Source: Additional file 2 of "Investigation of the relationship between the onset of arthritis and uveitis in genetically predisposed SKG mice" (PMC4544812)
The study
SKG mice (BALB/c background) carry a point mutation in ZAP-70 that alters T-cell receptor signalling and thymic selection, leaving self-reactive T cells; arthritis is induced by a microbial trigger. The authors inject fungal glucans (zymosan or curdlan) and examine joints, eyelids and the inside of the eye.

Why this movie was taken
It is the zymosan example of intravital videomicroscopy of the iris in a living, isoflurane-anaesthetised SKG mouse given one intraperitoneal injection of 3 mg zymosan at 7-8 weeks of age. Additional file 1 is the naive SKG counterpart. Leukocytes are labelled with rhodamine 6G, a dye taken up by all leukocytes. Single panel, monochrome camera, one region of the iris showing vessels and surrounding tissue (stroma). Methods give 10 s per video; the file has 299 frames. No clock or scale bar is visible in the frames supplied; sex and time after injection are not stated for this movie.

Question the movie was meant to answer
How do labelled leukocytes behave in the iris vessels and surrounding tissue after zymosan, in terms of rolling, adhesion and infiltration?

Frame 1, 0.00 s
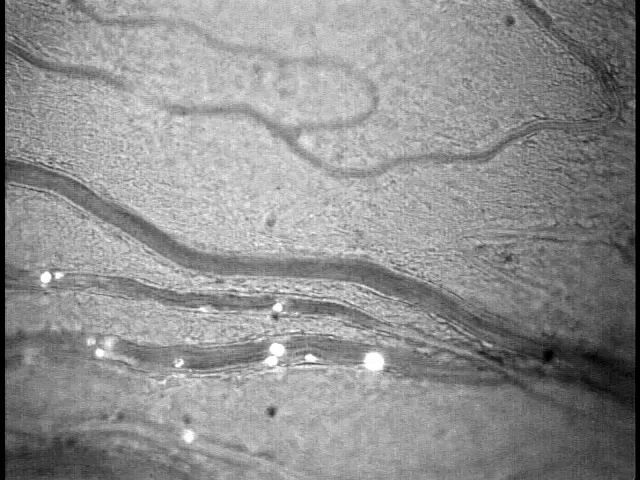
The iris is a thin, vascular sheet, and SKG mice have a BALB/c (albino) background, so little pigment hides its vessels. Red cells fill the lumens and darken them against the paler stroma, while leukocytes stand out because they take up rhodamine 6G. In other vascular beds, inflamed venular endothelium displays selectins that catch passing leukocytes and let them roll; chemokine signals then activate integrins, which bind ICAM-1 and hold the cells firmly before some cross into tissue. Zymosan, a glucan-rich yeast wall preparation sensed by Dectin-1 and TLR2, could drive this through systemic cytokines, and the mouse's self-reactive T cells might add to it. The movie asks which of these steps the iris reaches.

Already, about a dozen labelled leukocytes lie unevenly across the vascular bed. Most are in or along the two lower, roughly parallel vessels, several close to the wall, whereas the wide neighbouring vessel and the thin looping ones above hold no obvious labelled cells. That selectivity suggests the two are venules with activated endothelium, though flow direction is not yet known. One cell lies apart, beside a faint, deeper vessel, so it need not be in stroma. A single frame cannot separate rolling, adherent and free-flowing cells.

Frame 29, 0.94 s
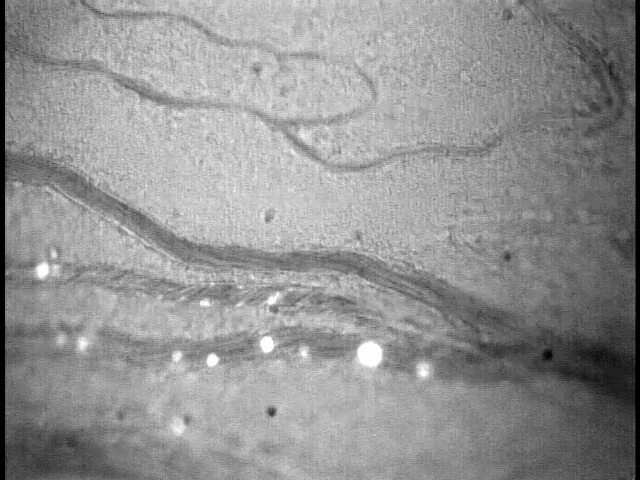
Leukocytes in the lower vessel are rolling, arresting and releasing side by side. Measured against the surrounding iris, the cells at its far end travel one and a half to three cell widths away from the vessel convergence. Upstream, the next large cell creeps well over half an ordinary cell width and a small wall cell about half, while the largest barely moves and one small cell between the two groups does not move at all. The smaller cell paired with the next large one creeps beside it for about 0.8 s, then jumps four widths the same way in about 0.1 s and slows abruptly. Its adhesive bonds, probably selectins and perhaps weak integrin contacts, seem to have given way to shear and re-formed downstream. A new cell appears upstream of the largest one and rolls slowly, so capture may continue.

Flow here therefore probably runs away from the convergence. Rolling supports a venule, and the vessels may merely overlap there. In the adjacent vessel, shifting red-cell texture suggests flow past its attached leukocytes. The isolated cell advances nearly one of its widths relative to the tissue, along the deeper vessel, as a slow roller would. No cell visibly crosses a wall.

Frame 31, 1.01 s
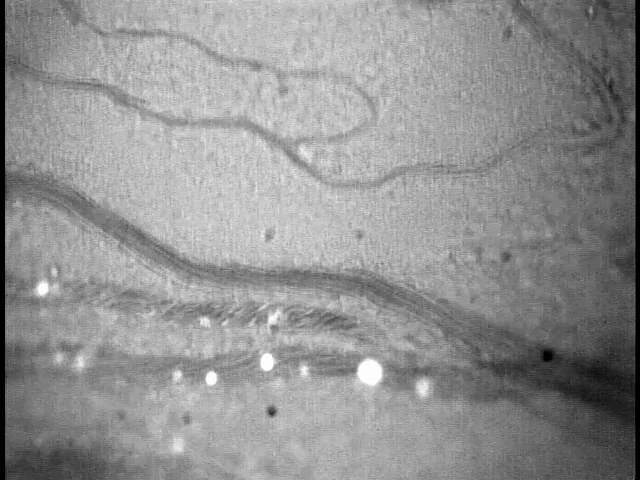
Over these 0.07 s the labelled leukocytes stay attached while the whole iris moves under them, probably with a breath. Vessels and leukocytes shift together by nearly two ordinary cell widths across the vessels' length, and nearly every leukocyte in the two lower vessels keeps its place along the wall, including the largest one and the late arrival upstream of it. One of the two cells at the far end moves a fraction of a cell width further from the convergence than its neighbours. This fits continued slow rolling, but is close to the measurement limit.

In the vessel just above, the slanted red-cell streaks rearrange from frame to frame while its leukocytes stay put. Blood therefore appears to be flowing past attached cells, so their adhesive bonds are withstanding shear, although so short an interval cannot distinguish firm arrest from slow rolling. The isolated cell moves with the tissue here, since slow rolling would not show in so short a time.

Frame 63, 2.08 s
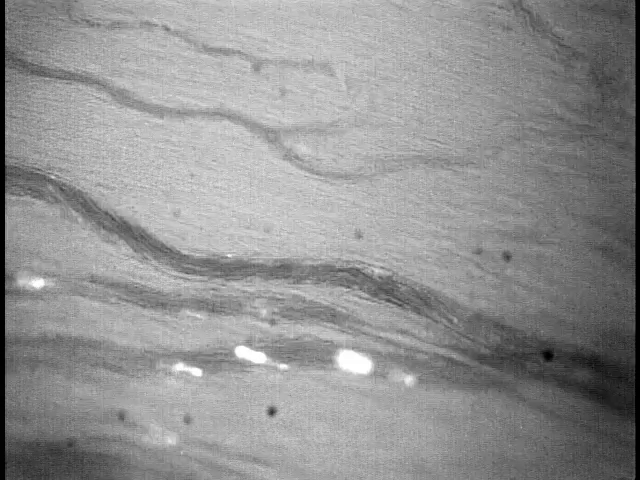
Slow rolling in the lower vessel now separates clearly from tissue motion, and each leukocyte moves at its own pace. While the vessel outlines stay nearly fixed until 1.9 s, the late arrival travels just over one cell width away from the convergence, and so does the cell that jumped earlier. The small wall cell covers about two widths and closes roughly one on its neighbour, which itself moves more than half a width; the largest cell advances about half. The small cell further along stays fixed to the wall. Such differences between cells in the same stream suggest that adhesive bonds, not blood speed, set the pace. The far-end pair is lost by 1.17 s, through release or the change of focus. In the adjacent vessel, one small leukocyte also rolls part of a width away from the convergence while its wall neighbour stays.

In the thin vessel above, a pale stretch poor in red cells passes the fork around 1.5–1.7 s and red cells refill it, probably a plasma gap moving many cell widths in under 0.2 s. No labelled cell is caught there, so perfusion continues without visible adhesion.

At 2.08 s the eye jerks, as it did at about 0.6 s; the stretched leukocytes are motion blur, not spreading. None visibly enters stroma.

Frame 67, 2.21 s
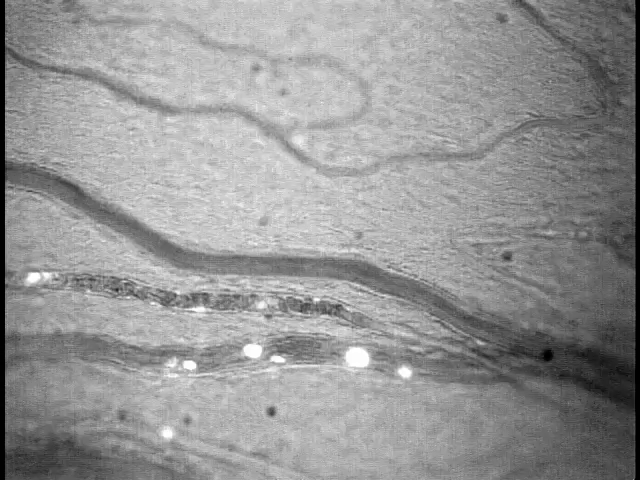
The leukocytes stay bound to the vessel walls through the eye jerk, which carries the tissue roughly three to four ordinary cell widths away and back, most likely with a breath. Leukocytes in the lower vessel keep almost the same spacing, and most regain compact outlines, confirming that their stretching was motion blur. Any rolling over this 0.13 s is too small to separate from tissue motion.

In the adjacent vessel, individual red cells or small groups now appear as coarse grains around the attached leukocytes, while the wide vessel looks smooth. The tissue is swinging back toward the convergence at this moment, against the flow in this vessel, so its motion probably cancels the blood's and freezes the red cells on the camera. Grains also appear in the lower vessel one frame earlier, when the swing is fast, which suggests that its blood runs the same way. Slower flow is not needed to explain them.

The isolated cell sharpens without clear displacement from its deeper vessel. A faint bright body beside the thin vessel's fork may be a weakly labelled leukocyte, making its apparent lack of adhesion less certain. No cell visibly crosses a wall.

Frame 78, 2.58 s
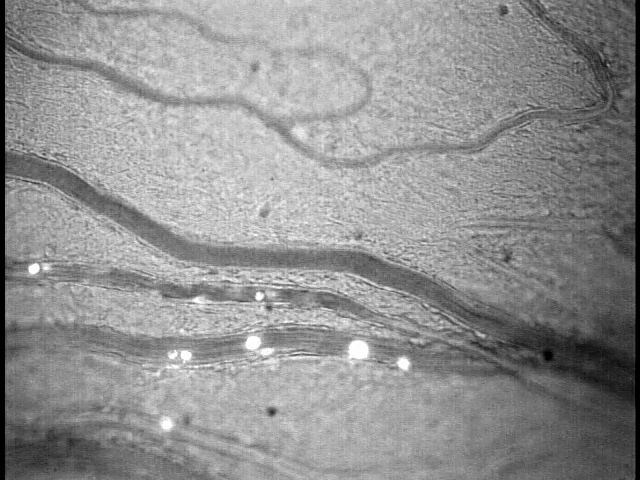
The leukocytes in the lower vessel resume uneven slow rolling as the eye settles. With the overall tissue shift discounted, the small wall cell slides more than one of its own widths away from the convergence, accelerating after 2.5 s as it draws up under the edge of its larger neighbour, which stays nearly put. Further along, the leading cell of a pair is fixed to the wall, as it has been since the start, while the trailing one, the cell that jumped in the first second, closes about half a width on it. The largest cell and the late arrival barely move, so differing adhesive bonds still best explain the unequal pace.

In the adjacent vessel, the coarse grains vanish by 2.28 s, once the tissue is still, and give way to changing dark and pale stretches, probably red-cell trains and plasma gaps streaming past leukocytes that remain attached. This fits grains produced by tissue motion matching the blood.

The faint body beside the fork moves only with the tissue; any creep of the isolated cell is too small to judge over this interval. No cell visibly crosses a wall.

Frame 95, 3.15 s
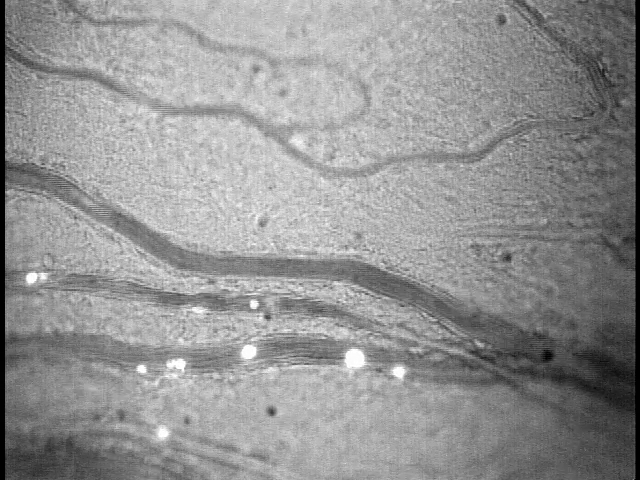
A leukocyte in the lower vessel lets go of the endothelium, is swept downstream and is caught again. The small wall cell slips under its larger neighbour, streaks past the downstream pair and stops just beyond it by 2.79 s, covering about eleven ordinary cell widths in 0.2 s. It then creeps only one or two more widths by 3.15 s. The streak can be followed through successive frames, so this is one cell. Fast release followed by slow rolling suggests that bonds fail under shear and new ones form on adhesive endothelium downstream. The large cells creep only about a quarter of a width meanwhile, and the trailing cell of the pair comes to rest against the leading one, which stays fixed.

In the wide vessel, a pale plasma gap races toward the convergence between 2.79 and 3.05 s, opposite to the rolling. This vessel is therefore probably an arteriole paired with a venule. In most other beds arterioles support little or no leukocyte adhesion [PMC5438556], which would explain its lack of adherent leukocytes, and its smooth look probably reflects fast flow. Plasma gaps cross the thin vessels too. No cell visibly enters stroma.

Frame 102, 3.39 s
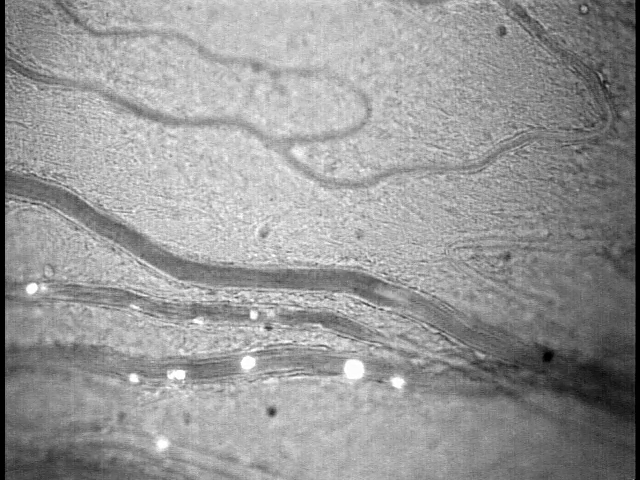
Slow rolling continues in the lower vessel, where the small cell caught earlier creeps nearly one ordinary cell width away from the convergence while the pair and the large cells barely move, once the shared tissue shift is discounted. In the adjacent vessel, a small, faint body near the lower wall at 3.29 s travels two to three cell widths the same way by 3.39 s. Its speed is close to that of the red cells there, roughly one cell width per frame, so it is more likely a free-flowing leukocyte or a small plasma gap than a roller. Its direction supports this vessel also being a venule, and it passes leukocytes that stay attached.

A second plasma gap runs down the wide vessel toward the convergence, strengthening the arteriole reading. It surges between 3.22 and 3.29 s, then slows, perhaps with the arterial pulse. Red cells also darken the thin loop near its fork, although sharper focus contributes. No leukocyte visibly enters stroma.

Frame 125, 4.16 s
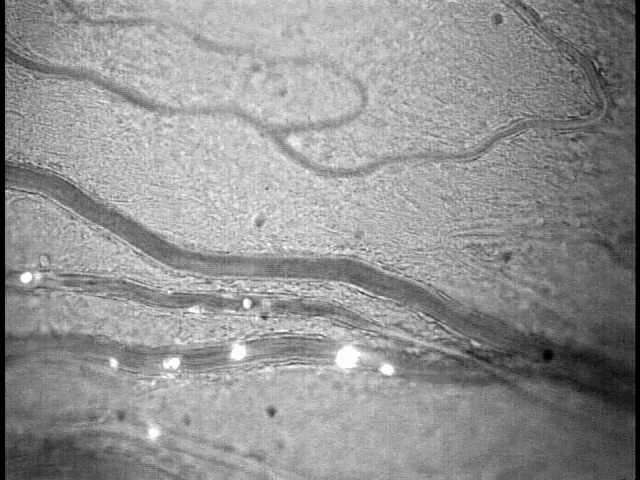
The small leukocyte in the lower vessel keeps rolling slowly, and its larger neighbours roll more slowly still. Relative to the surrounding iris, the small cell moves about two of its own widths away from the convergence, at an average pace a little slower than before, and the eye jerk at 3.66 s does not dislodge it. The largest cell, the next large one and the late arrival each advance between a third and just over half of an ordinary cell width, keeping much of their spacing, while the pair stays fixed. Such continuous, slow movement suggests that bonds form and break in balance, probably selectin bonds as in other venules, perhaps aided by partly activated integrins.

During the jerk, red cells in the adjacent vessel again appear as grains, which vanish by 3.76 s. This second coincidence supports the view that tissue motion briefly matches blood flow there. The wide vessel shows no grains, as expected if its blood runs the opposite way.

The faint, fast body can no longer be followed. The isolated cell advances nearly half a width along the deeper vessel, and one small leukocyte in the adjacent vessel rolls about a third. No leukocyte visibly crosses a wall.

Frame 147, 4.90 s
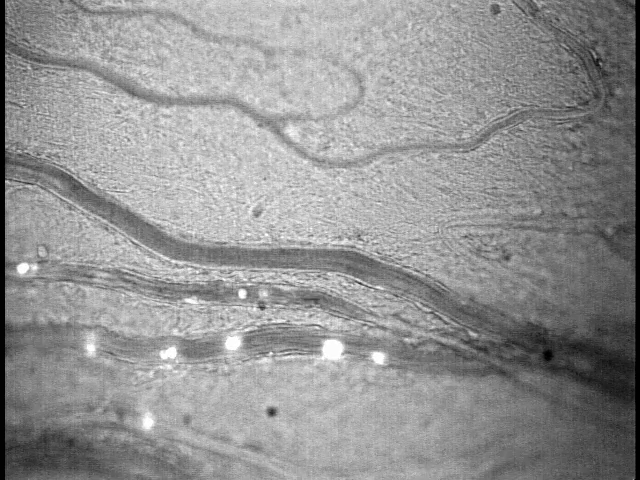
A fast leukocyte is caught from the stream of the lower vessel. It shows as a haze beside the largest cell at 4.16 s, a smear reaching the next large cell at 4.30 s, extra signal at the pair at 4.40 s, and a second body beside the slow roller by 4.53 s. Successive frames link these positions into one path, crossing about three ordinary cell widths per frame, tens of times faster than it rolls, before endothelium or the roller itself binds it. It resembles the release and recapture seen a second and a half earlier.

The roller gains two to three of its own widths on the pair, mostly before 4.66 s. It then slows, perhaps through contact with the newcomer or new bonds. The largest cell also rolls about one ordinary cell width downstream, speeding up late in the interval, so its adhesion is not permanent.

The isolated cell creeps about a third of a width along the deeper vessel, and one leukocyte in the adjacent vessel a little less, past a wall neighbour that stays fixed; none visibly crosses a wall.

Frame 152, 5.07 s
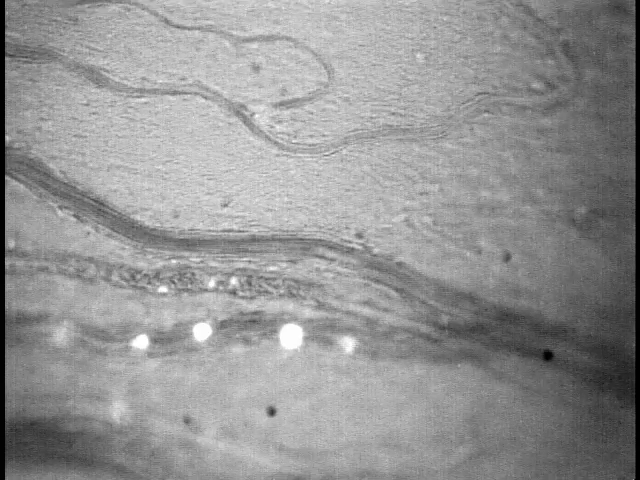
The largest leukocyte in the lower vessel now rolls more clearly. It gains about one ordinary cell width on the next large cell, continuing across the eye jerk, and leaves the late arrival behind by a similar distance. Its neighbours and the leukocytes in the adjacent vessel barely move relative to the tissue. Weakening of its bonds could make it roll while others hold. A large body, possibly a cluster, would also feel more drag. The dimmed slow roller gains little on the pair.

Red cells in the adjacent vessel turn grainy again at 5.07 s, just as the tissue turns and starts back toward the convergence, against the flow. Blood moves only about one cell width per frame in this vessel, so even the early part of the return can cancel it while the attached leukocytes still look compact. Grains therefore need not mean that flow slows. The wide vessel, which flows the other way, stays streaked, and no leukocyte visibly enters stroma.

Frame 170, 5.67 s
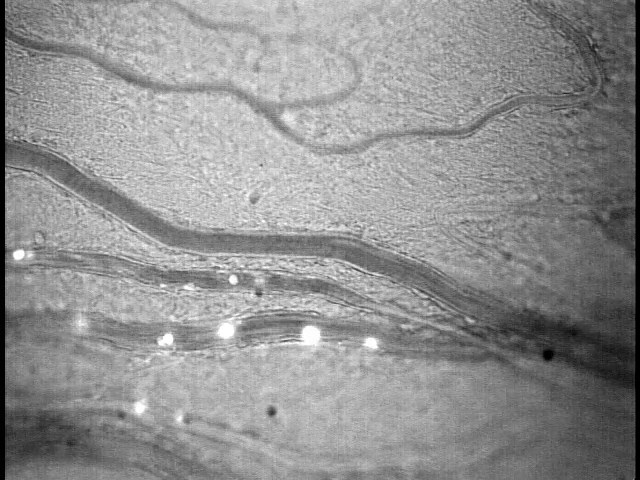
A leukocyte is newly captured in the deeper vessel while another breaks free in the lower one. From about 5.2 s a small body travels quickly along the deeper vessel toward the isolated cell, decelerates, and by 5.47 s is bound and creeping about four cell widths behind it. Fast approach followed by slow movement is what tethering to adhesive endothelium would produce. The isolated cell itself advances almost half a width the same way.

In the lower vessel, the slow roller and the newcomer lie almost together at 5.17 s. One then moves away from the convergence, covering roughly one to two of its own widths per tenth of a second and speeding up until it is lost after 5.47 s, released or out of focus. The dimmer body stays, so the contact did not hold both; which one left is unclear. The largest cell keeps rolling, advancing about half an ordinary cell width over the second half-second after its burst, and one leukocyte in the adjacent vessel also moves about half a width.

The grains in the adjacent vessel fade as the tissue comes to rest, while its wall cell remains in place. No leukocyte visibly enters stroma.

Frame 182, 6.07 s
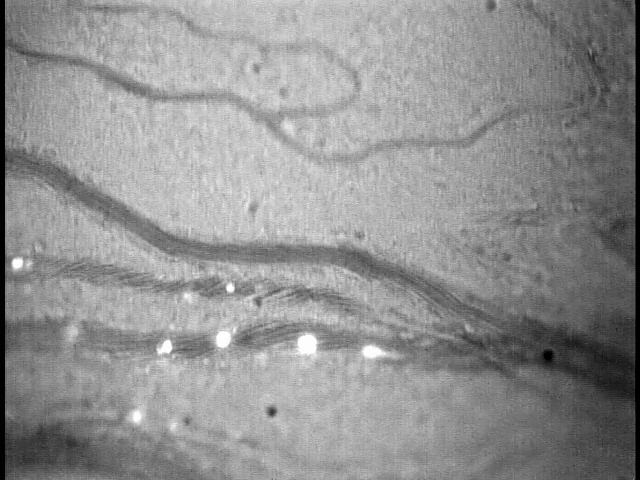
Another leukocyte is probably being delivered to the adhesive endothelium of the lower vessel. A faint body lies about seven ordinary cell widths upstream of the late arrival at 6.01 s, and by 6.07 s a bright tail adjoins that cell. If this is one cell, it came from the convergence at near free-flow speed, matching the rolling direction. It may be tethering to the wall or to the bound cell, or merely passing. The large cells creep about a quarter of a width and the pair holds, but the dim roller left behind regains slow motion, advancing most of a width.

The newly caught body in the deeper vessel creeps about half a width toward the isolated cell, which moves on a little itself, so both appear to roll slowly in that vessel.

Red cells form slanted bands in both lower vessels as the iris shifts across their length. That motion could tilt the red-cell streaks, so the bands do not establish slowed flow. No leukocyte visibly enters stroma.

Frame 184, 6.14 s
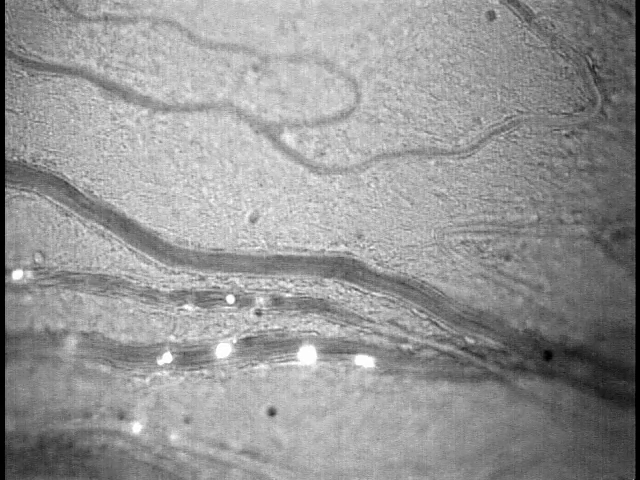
A newly delivered leukocyte is probably passing over or beside the late arrival in the lower vessel, slowed by the contact. The bright tail on that cell's upstream side at 6.07 s merges with it by 6.11 s, and at 6.14 s a second lobe projects from its downstream side. If this is one cell, it covered roughly two ordinary cell widths in 0.07 s, slower than its approach but much faster than the slow rollers, as expected from brief bonds to the wall or the bound leukocyte. Alternatively, the newcomer has stopped and nudged the bound cell forward. The other large cells and the pair keep their spacing.

In the adjacent vessel, a faint, pale body sharpens just upstream of the small rolling cell. It has kept the same place in this vessel for seconds while that cell moved away from it, so it is more likely a dim adherent leukocyte than a plasma gap.

As the iris motion eases, the slanted red-cell bands give way to lengthwise streaks, supporting the view that motion tilted them and that flow continued. No leukocyte visibly enters stroma.

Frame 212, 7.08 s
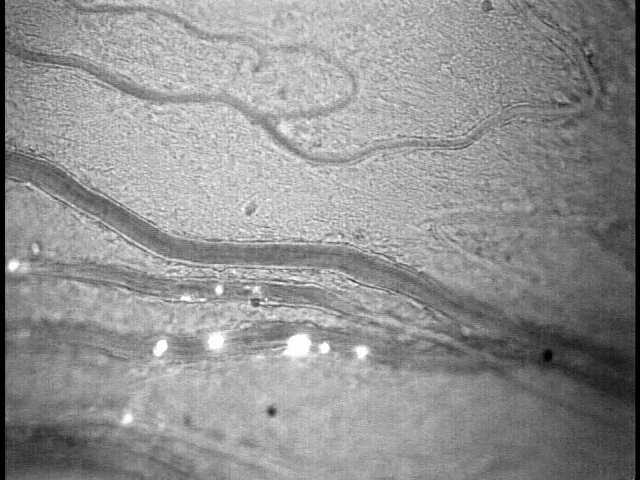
The newly delivered leukocyte has passed its bound neighbour in the lower vessel and slowed sharply, showing adhesive capture. By 6.31 s a separate small cell lies about three ordinary cell widths downstream of the late arrival, which keeps its own slow pace; this excludes the alternative that the newcomer stopped and nudged it forward. The newcomer then advances less than one width by 6.78 s and only slightly more by 7.08 s, so new bonds now resist shear. The dim roller beyond the pair speeds up, advancing three to four ordinary widths between 6.44 and 6.91 s before being lost to focus.

The small leukocyte in the adjacent vessel rolls about one width further from the convergence relative to both its fixed wall neighbour and the pale body, continuing the slow movement it has shown throughout. This supports a second venule with reversible adhesion.

In the deeper vessel, the small body and the isolated cell each advance more than half a width. No leukocyte visibly enters stroma.

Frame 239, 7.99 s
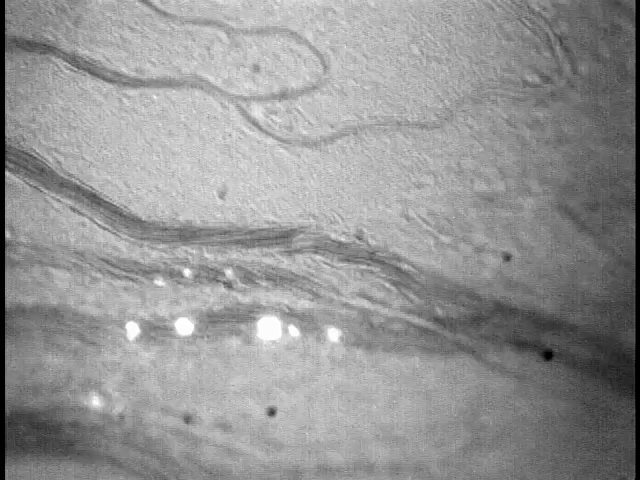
Leukocytes in the lower vessel keep rolling, but slowly and partly in step. Over 0.9 s the largest cell, its next large neighbour and the newcomer each advance a third to a half of an ordinary cell width relative to the iris, while the late arrival almost stops and the pair hardly moves. Cells that creep together keep much of their spacing and can look firmly held. The newcomer's capture has held under shear; in other beds slow rolling depends on E-selectin [PMC3919751] and partly activated β2 integrins [PMC8417109], but neither is reported here. The shift at 7.99 s carries stroma and vessels along, so it is eye motion.

In the adjacent vessel the small leukocyte gains about half its width on the pale body. That body blurs as focus deepens, then returns as a compact bright spot in the same place, which strengthens its reading as an adherent leukocyte, probably at another depth in the lumen.

The thin vessels stay perfused without obvious new capture: red-cell columns and plasma gaps alternate past the fork within tenths of a second. In the deeper vessel, the small body rolls one to two widths toward the isolated cell, which itself advances about half. No leukocyte visibly enters stroma.

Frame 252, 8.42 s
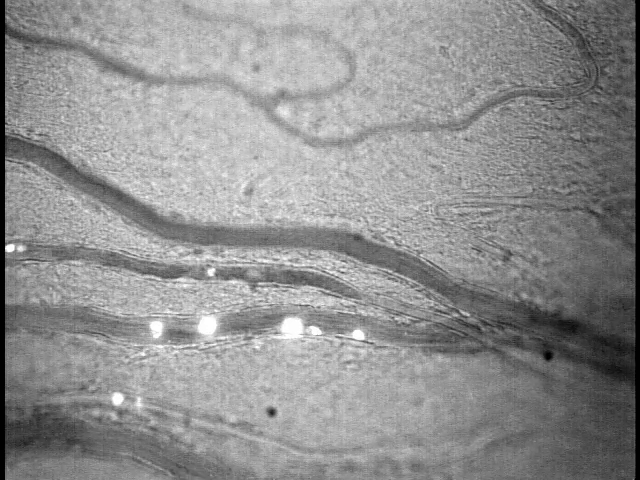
The leukocytes in the lower vessel stay bound while an eye jerk returns the tissue two to three cell widths. The largest cell and the late arrival do not measurably advance, whereas the next large cell and the newcomer creep a fraction of a width and the pair stays fixed. With only 0.4 s to judge, this is a slow stretch of rolling rather than proof of firm arrest.

During the jerk at 8.05 s, red cells look coarse in the lower vessel while the bound leukocytes smear; the adjacent vessel's grains are clearest a frame earlier, as the return begins. Tissue moving against the blood's direction would do exactly this, with the slower venule matched first, whereas the wide vessel, flowing oppositely, stays smooth.

In the adjacent vessel, the pale body now interrupts the red-cell column without moving, as a dim adherent leukocyte filling much of the narrow lumen would. The small creeping cell fades to a faint patch near the wall, probably through focus. The two leukocytes further downstream return to view with the tissue shift, still attached.

Sharper focus places the isolated cell along the deeper vessel's course, and it and the small body behind it both advance part of a width. An intravascular, slowly rolling position is therefore likelier than stroma. No leukocyte visibly crosses a wall.

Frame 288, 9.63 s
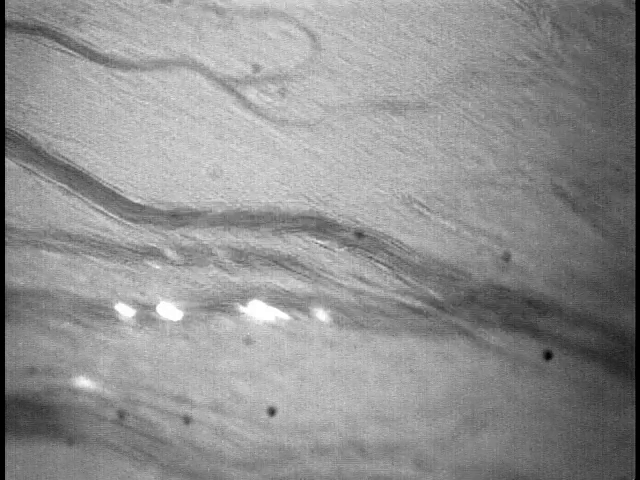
The leukocytes roll on slowly and unevenly. Before the eye jerk at 9.63 s, the next large cell in the lower vessel gains more than half an ordinary cell width on the pair, and the late arrival and newcomer each advance a similar distance, closing about a third on the largest cell. The largest cell moves less, and the pair's wall-bound cell hardly at all, so tissue motion or changed magnification cannot explain this. Adhesive bonds probably turn over at different rates in each cell. A small body also emerges at the largest cell's downstream edge from about 9.03 s, perhaps another leukocyte or part of a cluster.

In the adjacent vessel the small leukocyte rolls nearly one of its widths further from the fixed pale body. In the deeper vessel the small body closes about one and a half ordinary widths on the isolated cell, supporting rolling in a third venule. The stretched cells at 9.63 s are motion blur. No leukocyte visibly enters stroma, so this clip shows rolling and reversible adhesion without visible infiltration.

